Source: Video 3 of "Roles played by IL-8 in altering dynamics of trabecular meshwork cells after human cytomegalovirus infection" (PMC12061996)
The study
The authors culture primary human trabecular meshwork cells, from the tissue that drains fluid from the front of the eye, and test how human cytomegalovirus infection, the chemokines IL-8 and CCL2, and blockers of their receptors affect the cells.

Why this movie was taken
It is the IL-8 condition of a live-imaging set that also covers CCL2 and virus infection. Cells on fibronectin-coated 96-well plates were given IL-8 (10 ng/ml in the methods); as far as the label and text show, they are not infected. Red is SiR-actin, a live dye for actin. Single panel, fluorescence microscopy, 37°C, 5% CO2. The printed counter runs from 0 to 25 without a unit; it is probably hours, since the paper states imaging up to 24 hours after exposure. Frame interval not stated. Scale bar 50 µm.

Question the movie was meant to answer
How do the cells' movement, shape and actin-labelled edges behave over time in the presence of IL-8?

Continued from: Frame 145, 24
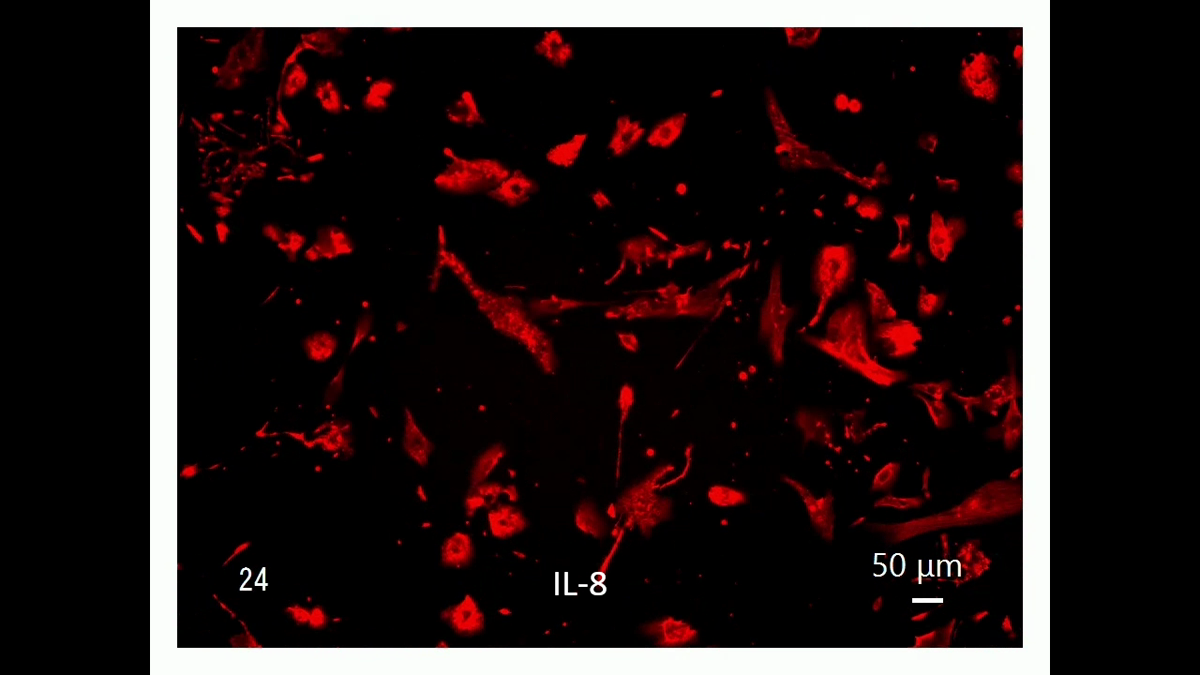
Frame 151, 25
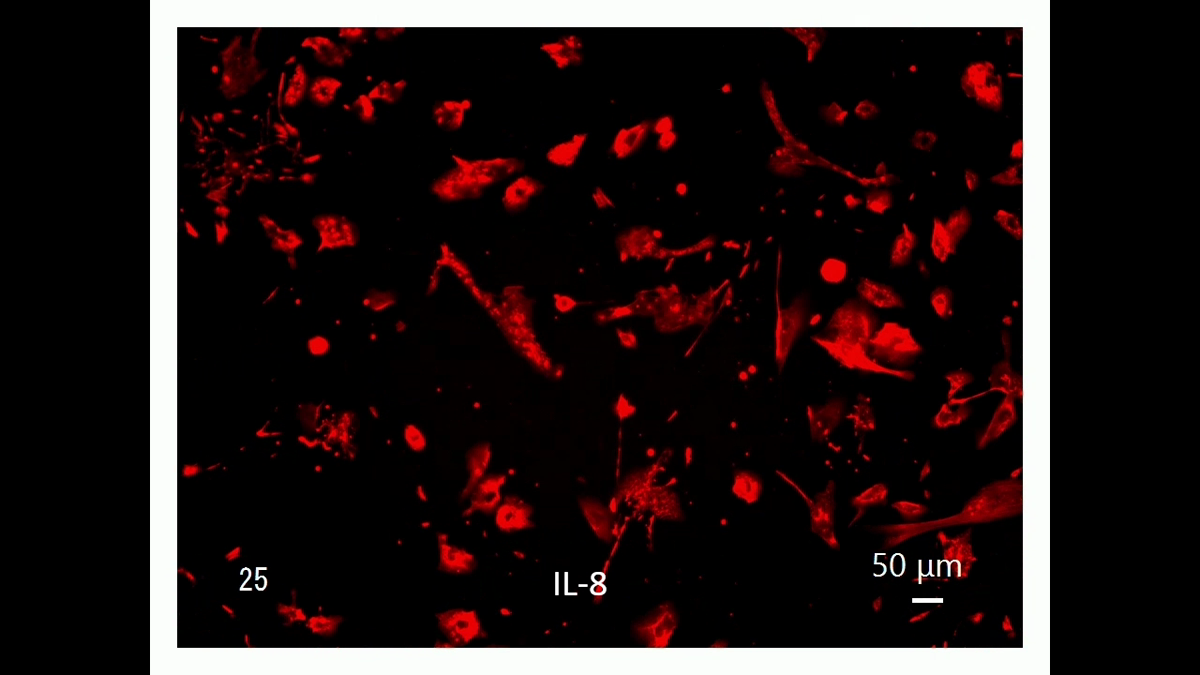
The culture ends as it has behaved throughout, with division, rounding and edge withdrawal running side by side. The two small, bright balls at upper right have become separate, angular bodies, and the joined spindles on the left have parted, strengthening the case for daughters. At upper left, the cell that looked single at clock 22 now lies as two bodies. The spindle right of centre drops its lower tail and becomes a smooth ball, probably entering mitosis, though detachment or death stays open. A ring-like cell on the left also rounds up, and one in the upper central row becomes two-lobed, possibly in cytokinesis. The rigid, bright cell nearby has not changed since clock 19, so it is probably dead.

The ragged cell beside the central cell becomes speckled again, while the faint spindle that had lain against its left end shrinks to a small, bright body on a thread. The large cell below centre breaks its right arm into pieces, probably as adhesions fail under tension. The narrow cell right of centre spreads a faint lamella beside a thin, straight process. The central cell ends some 280 µm long, stretched between its old upper anchor and its lower-right front.

Across the movie, cells stay motile and proliferative in IL-8. Cells in medium alone move, divide and shorten much the same, so no IL-8 effect stands out.

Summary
Trabecular meshwork cells link contractile actin to fibronectin through integrin adhesions, so their shape reflects protrusion, tension and grip. At clock 0 they are sparse, often spindle-shaped, with some already ragged. By clock 3 many shorten as retraction outweighs spreading, and from clock 6 protrusion and withdrawal alternate. Tails form, thin, break or recoil, probably as adhesions fail. The central cell shows this best: its body crawls about 200 µm in one direction from clock 3 to 17, trailing long arms, breaks free at clock 17, then turns and stretches to some 280 µm against its old upper anchor. The abandoned arms fragment from clock 19. Many edges become beaded, and several regather; even the stationary beaded patch yields, or is crossed by, a smooth, motile cell by clock 23, while the upper-left starburst stays as rods and dots. From clock 7 rounded cells repeatedly become two separating bodies, with the clearest case at clocks 20 to 22. One upper central cell goes rigid from clock 19 and has probably died.

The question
In IL-8, cells remain motile, taking steps of about 13 µm per clock count, and most end close to where they began, although the central cell and the large cell below centre travel persistently for several counts. Clearly elongated cells fall from nearly half to about a quarter by clocks 1 to 3. Actin-rich edges extend, anchor, bead and withdraw, often reversibly, and neighbours behave differently. A companion movie labelled Media, presumably the untreated control, shows the same: elongated cells fall from half to under a quarter, steps are again about 13 µm, separate bodies rise about 1.8-fold in both, and tethers and beaded cells appear too. The doubling of actin brightness is also shared, so it probably reflects dye uptake. With one field per condition and different starting densities, a small IL-8 effect cannot be excluded, but none is visible. Light, dye and recovery from handling could drive the shared early shortening.

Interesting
First, separate bodies rise from about 37 to 65. If this is mostly division and the counter is in hours, doubling takes roughly 30 hours, faster than the 2.5 to 4 days reported for early-passage human trabecular meshwork cells (PMC6667097). Medium alone does the same, so IL-8 is not needed. Fragments and arriving cells also contribute. A nuclear marker with lineage tracking, EdU and a caspase reporter would test it.

Second, crawling cells leave material behind: the central cell's arms keep their course after its body departs (clock 17), the left spindle sheds a strand of about 110 µm (clock 11), and a bright body about 30 µm across draws away from the large cell below centre on a stalk (clocks 19 to 24). These may be adhered retraction fibres and a detached cell fragment; the detachment is clear, their identity is a guess. A nuclear and membrane dye with paxillin and tetraspanin-4 imaging would help.

Third, actin shifts between continuous edges and dots or rods (clocks 16, 18 to 19 and 23 to 25). Human trabecular meshwork cells do form matrix-degrading podosomes and invadopodia (PMC3734281), but podosomes last minutes, whereas many dots here stay put for several counts, so retraction remnants fit better. The dye may contribute, since SiR-actin slowed HeLa cell migration (PMC12684325). Cortactin staining, a fluorescent-gelatin assay and lower dye doses or LifeAct could separate these.

